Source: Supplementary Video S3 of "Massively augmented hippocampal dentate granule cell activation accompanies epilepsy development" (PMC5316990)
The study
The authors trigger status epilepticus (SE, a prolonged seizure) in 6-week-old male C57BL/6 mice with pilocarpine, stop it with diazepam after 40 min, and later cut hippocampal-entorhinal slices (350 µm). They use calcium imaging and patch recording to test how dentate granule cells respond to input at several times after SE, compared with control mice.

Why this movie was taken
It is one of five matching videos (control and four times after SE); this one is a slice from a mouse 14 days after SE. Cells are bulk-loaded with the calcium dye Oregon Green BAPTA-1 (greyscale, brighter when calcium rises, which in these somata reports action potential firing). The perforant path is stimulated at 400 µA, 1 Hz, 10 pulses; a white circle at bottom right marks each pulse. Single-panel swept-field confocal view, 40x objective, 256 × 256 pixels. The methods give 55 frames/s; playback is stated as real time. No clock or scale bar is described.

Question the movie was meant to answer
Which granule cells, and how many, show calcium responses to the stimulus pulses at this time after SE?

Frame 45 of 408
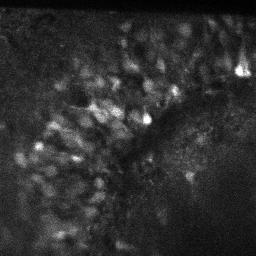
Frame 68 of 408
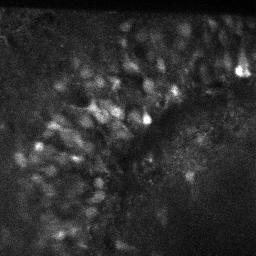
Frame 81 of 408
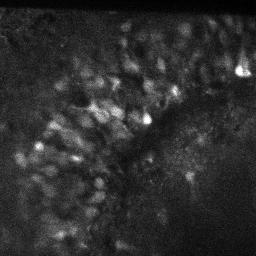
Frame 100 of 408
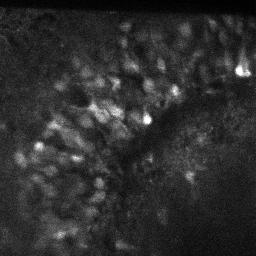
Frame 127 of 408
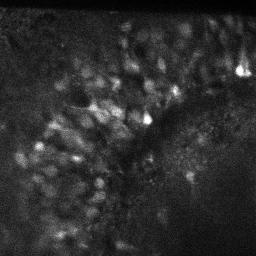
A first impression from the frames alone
Recruitment 14 days after SE is sparse and does not grow, although slices before and after this time are reported as hyperactive. At least eight somata step up repeatedly with the pulses while most of the band stays level, and no delayed or population discharge follows. The earlier matched comparison gave 8 of 135 bright spots here, 6 of 122 in control, and about 35 to 50% at 3 to 7 days, 2 to 3 months and 6 months. A dip between two hyperactive periods would be unexpected if excitability only worsened after SE. It could mean that early hyperexcitability is compensated for a time, for example by regrown inhibition (inference), and later returns by another mechanism. Weaker perforant path drive in this one slice would look the same. The fraction also depends on the denominator: about 6% of all bright spots, or roughly a tenth of distinguishable granule cells.

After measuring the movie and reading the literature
Few cells respond two weeks after prolonged seizure
In one slice taken two weeks after a prolonged seizure, about one in ten granule cells answered the pulses reliably, about as few as in the control slice and far fewer than in the earlier and later slices; the authors already report and plot this temporary recovery.

Dentate granule cells normally act as a gate: a volley in the perforant path makes only a few of them fire. The first reader saw that 14 days after status epilepticus this slice still does so, although earlier and later slices do not, and suggested a temporary compensation.

What could not be tested comes first. There is one 14-day movie, no fibre volley, no picrotoxin clip and no inhibitory current for this slice. The cause of the sparseness is not visible in the pixels.

The observation holds. After removing pulse-locked movement, 12 of 140 somata (9%) stepped up reliably at 14 days, against 25 of 182 (14%) in control, 65 of 106 (61%) at 3-7 days, 63 of 85 (74%) at 2-3 months and 70 of 124 (56%) at 6 months; the order survives stricter thresholds. My first, bright-only count of 5 of 63 was too low, since it missed four of the six strongest responders, which are dim. If one event is enough, 26 of 140 (19%) respond, against 31 of 182 (17%) in control. Injected 5% steps were found 97% of the time, but 2-3% steps and cells firing on half the pulses were often missed.

The set does not grow: 44 events on the first five pulses, 35 on the last five. No other movie grows either, so this is no mark of 14 days. No discharge follows the train. The tissue shifts by about 0.16 pixel with each pulse, which makes edges flicker and could mislead counts by eye.

The finding is the paper's own. The authors state the return to control-like levels at 14 days and the later collapse, plot it in Fig. 1c and show this field in Fig. 1a.

The interpretation is partly supported. In group data inhibitory currents partly recover, latency is normal and picrotoxin recruits nearly all cells. Yet the link is a correlation, and no 14-day slices appear in the chloride and glutamine tests. Recovery is incomplete: the 400 µA median is 43%, twice control, from seven slices of three mice, and miniature currents remain 13% small. This clip is sparser than its own group, so weaker drive here remains possible; the field-potential curves are normalised and cannot exclude it. All five cells marked at 100 µA in Fig. 1a match movie peaks, which fits stable responders or, less likely, a 100 µA clip.

In sum, a correctly seen effect, already published with better statistics than one movie can give.

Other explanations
1. Weaker drive in this slice (about 20-25% as the main cause here, lower for the group). For: 9% reliable, or 19% with any event, is below the 14-day 400 µA median of 43%. Against: the group input-output curve overlaps control, but it is normalised to its own maximum, so a smaller absolute input is not excluded. 
2. Deafferented or dead cells (about 5% for the group). Against: PTX with a tetanus activates nearly all cells and never-active cells were excluded. Not given for this slice. 
3. Poor sensitivity (about 5%). For: responses of 2-3% or on few pulses are largely missed. Against: 5% steps are found in 97%, and the noisier 2-3 mo movie still shows 74%. 
4. Pulse-locked motion (<5%). Removing it changes the bright count only from 6 to 5. 
5. The clip being the 100 µA recording (about 10%, inference). All 5 of 5 cells marked as 100 µA responders in Fig. 1a lie within 6 px of one of six movie peaks; random ROIs give 0.18 of 5 on average and never 5 in 20,000 draws. The same cells answering at both strengths explains this equally well. Figure positions were read by hand after the peaks were known.

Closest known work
PMC5316990 (source, opened): the same finding, movie and reading, with group statistics. What is left as new is small: no growth over ten pulses (true of all five movies), and five 100 µA responders that also respond in this clip. PMC8805193 (opened in passages): suggests that a retained balance of excitation and inhibition limits CA3 in the weeks after SE; a similar idea of interim compensation, but at mossy fibre to CA3 synapses, and it cites the source only for increased dentate excitability. PMC4886220 (opening of the abstract only): rat dentate gate altered early, in vivo; no recruitment time course. The rat studies of recovery cited by the source (its refs 39, 46) were not opened; per the source, recovery in many of them lasts, unlike in mice.

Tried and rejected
Raw difference maps at 14 d: the pulse-locked shift draws edges. Motion as the source of all responses: strong peaks survive correction. Bright-only ROIs as the best count: they missed four of six strong dim cells, so dim ROIs were added. Two of eight ROI-free peaks: not confirmed by a nearby ROI. ROI-free counts as fractions: dendrites and neuropil add peaks. Growth and late discharge: not found. Fig. 1a against the control movie by eye: only partial overlap, so figure-movie identity is not general.

